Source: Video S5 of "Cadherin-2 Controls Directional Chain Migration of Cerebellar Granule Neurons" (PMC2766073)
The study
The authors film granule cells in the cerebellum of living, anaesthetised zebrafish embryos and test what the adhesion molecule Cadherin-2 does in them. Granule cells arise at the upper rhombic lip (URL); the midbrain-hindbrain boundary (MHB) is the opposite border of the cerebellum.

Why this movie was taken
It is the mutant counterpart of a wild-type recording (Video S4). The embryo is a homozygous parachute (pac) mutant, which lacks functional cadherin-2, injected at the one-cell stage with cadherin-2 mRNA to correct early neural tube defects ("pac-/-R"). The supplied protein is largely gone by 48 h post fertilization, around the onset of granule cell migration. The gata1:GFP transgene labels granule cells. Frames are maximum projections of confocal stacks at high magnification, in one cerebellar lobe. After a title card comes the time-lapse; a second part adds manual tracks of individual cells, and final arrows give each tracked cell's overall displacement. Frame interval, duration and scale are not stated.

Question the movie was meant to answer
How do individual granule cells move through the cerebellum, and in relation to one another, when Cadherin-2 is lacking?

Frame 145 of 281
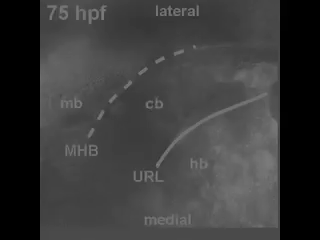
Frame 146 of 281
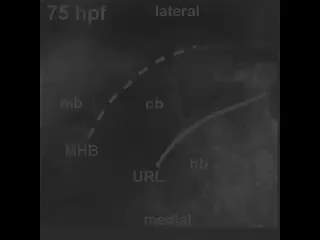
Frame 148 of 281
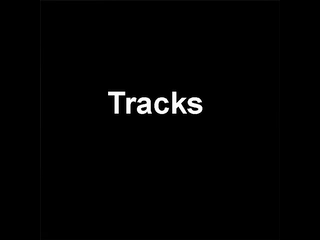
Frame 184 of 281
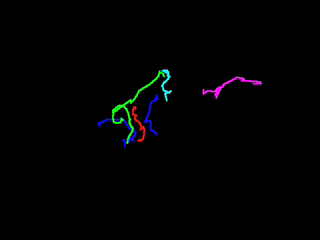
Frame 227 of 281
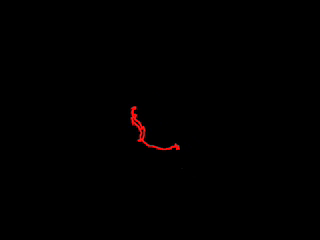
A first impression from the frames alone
Mutant cells that reach the MHB appear to turn along it and hook medially. Three of eight tracked cells make a similar manoeuvre. The cell with the loop, the cell running in from the lateral group, and the cell that dithers and then veers anteriorly all approach the MHB and bend medially. If the tracks share the recording's coordinates, the bends lie about one cell width or less from the MHB line drawn at 55 hpf. None clearly enters the midbrain, and no bright granule cells lie beyond the boundary at 75 hpf. The notes describe these paths singly as poor persistence. Together they suggest that the MHB still acts as a barrier or turning cue with little Cadherin-2. The lost function may then be the steady approach to the boundary, not the response to it. The medial sense of the turn could itself be abnormal. Shared medial tissue flow is the main alternative.

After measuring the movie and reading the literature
Mutant granule cells near the midbrain boundary
In one zebrafish embryo short of Cadherin-2, none of eight tracked granule cells crosses the midbrain-hindbrain boundary, but only two of the four that come close make a sharp turn there, five of the eight turn as sharply elsewhere, and the paper's own figure already plots these paths beside the boundary.

First, what could not be tested. There is no live boundary marker, no depth information, no second tracked embryo of this kind, and no wild-type turn rate to compare with. Whether cells sense the midbrain-hindbrain boundary (MHB) is therefore open.

The first reader proposed that three granule cells short of Cadherin-2 reach the MHB, turn along it and hook towards the midline, as if it still acted as a barrier or cue.

The paths are real, but the claim needs trimming. The coloured tracks are drawn at a different scale and position from the recording. Unadjusted, the tips miss the cells; after one rescaling they land on bright cells, for each cell predicted from the others, and agree with the dots in Figure 3 to about one pixel. Placed correctly, the three cells stay about 5-7 um from the boundary. That is still roughly one cell width, but the paper's two sets of boundary lines differ by up to about that much.

The three paths are not one manoeuvre. One cell begins beside the boundary and glides medially along it without a sharp turn. One loops back 7-8 um from it. The third moves forward and medially, and its sharp turn about two hours later takes it backwards and slightly laterally. A fourth cell, cyan, comes as close to the Figure 3 line and ends up lateral. Six of eight sharp turns happen farther away, up to 44 um. Against my reading, the rate of turning is higher within 12 um (12 of 22 windows against 29 of 151), though these windows overlap and come from three cells.

Broad tissue movement is not supported: while one cell moves 13 um medially, neighbours drift laterally and the dim background barely moves. Local flow or crowding remains possible, because the three cells move medially together for a time and converge on one spot.

None of eight tracked cells crosses, though only four came close. Wild-type cells also travel along the MHB and build medial and lateral clusters near it, so confinement and a medial end point are ordinary. Mutant cells in a normal brain do not repeat the hook.

The source paper plots these tracks beside the boundary in Figure 3N but describes migration in all directions. Other zebrafish rhombic-lip neurons are known to reach this boundary and then follow it.

My reading (inference, about 60%): poorly directed cells confined by a normal anatomical edge. An active cue is possible (about 15%). The useful by-product is practical: this movie's track layer must be rescaled before it is overlaid.

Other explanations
1. MHB as an active turning cue that survives loss of Cadherin-2. For: two near turns of the same sign and size; windows near the line turn more often. Against: 2 of 4 near cells do not turn sharply; after their turns the two others do not keep going medially (medial blue goes slightly lateral, looping green goes medial then lateral); cyan goes laterally; 6 of 8 sharp turns are elsewhere; 0 of 1 comparable movie repeats it. About 0.15.
2. Shared medial tissue flow. Against: in frames 42-46 lateral green moves 12.9 um medially while right blue goes 4.1, cyan 2.0 and red 0.7 um laterally; midbrain and hindbrain background windows move about 1 um or less along the MHB. For: the three named cells all move medially in frames 46-50 (+5.8, +4.6, +8.7 um), so local flow is possible; the dim background is a weak test, its sensitivity was not checked on a known shift, and one medial window gave an unreliable jump. About 0.08.
3. Neighbour crowding or following in the medial cluster forming there: the three cells converge on one place within about 2 h. Untested. About 0.12.
4. Tracking or projection artefact. Invented tracks are excluded because mapped tips follow bright cells; depth movement seen as a turn, or an identity swap in the crowded cluster, is not excluded. About 0.05.

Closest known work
Nearest: PMC2766073 (opened; source). Same cells and tracks plotted against the MHB, and WT movement along the MHB. Left over: only a distance-resolved look at turning in 8 tracks, which is inconclusive.
PMC6132429 (opened): earlier-born rhombic-lip neurons (tegmental hindbrain nuclei) in zebrafish cross the cerebellum to the MHB and then follow it ventrally. Same reach-then-follow behaviour at the same boundary; different cell type, no Cadherin-2 loss, ventral direction.
PMC2764855 (opened): synopsis of the source; mutant cells move in random directions and the orienting signal for the leading cells is unknown.
Seen only as abstract openings: PMC2857861 (basement membrane as boundary for other zebrafish hindbrain neurons), PMC5541008 (MHB lineage restriction), PMC5877811 (Netrin-1 confines rhombic-lip neurons to the CNS).

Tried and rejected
- Using the tracks at face value on the 55 hpf frame: tips miss the cells until rescaled.
- First automatic tip-following confused the two green and two blue tracks; corrected from the pixel list of a check before fitting.
- 'All three turn at the MHB': rejected by lateral green.
- 'The turn is medial': rejected for medial blue's sharp turn and by cyan.
- Broad shared flow: not supported, but a weak test.
- WT turn rate by distance: not run; the S4 tracks are few and nearly straight. Unlabelled-neighbour and 3D tests cannot be run on these projections.
- Searches for granule cells crossing the MHB in guidance mutants found nothing usable.

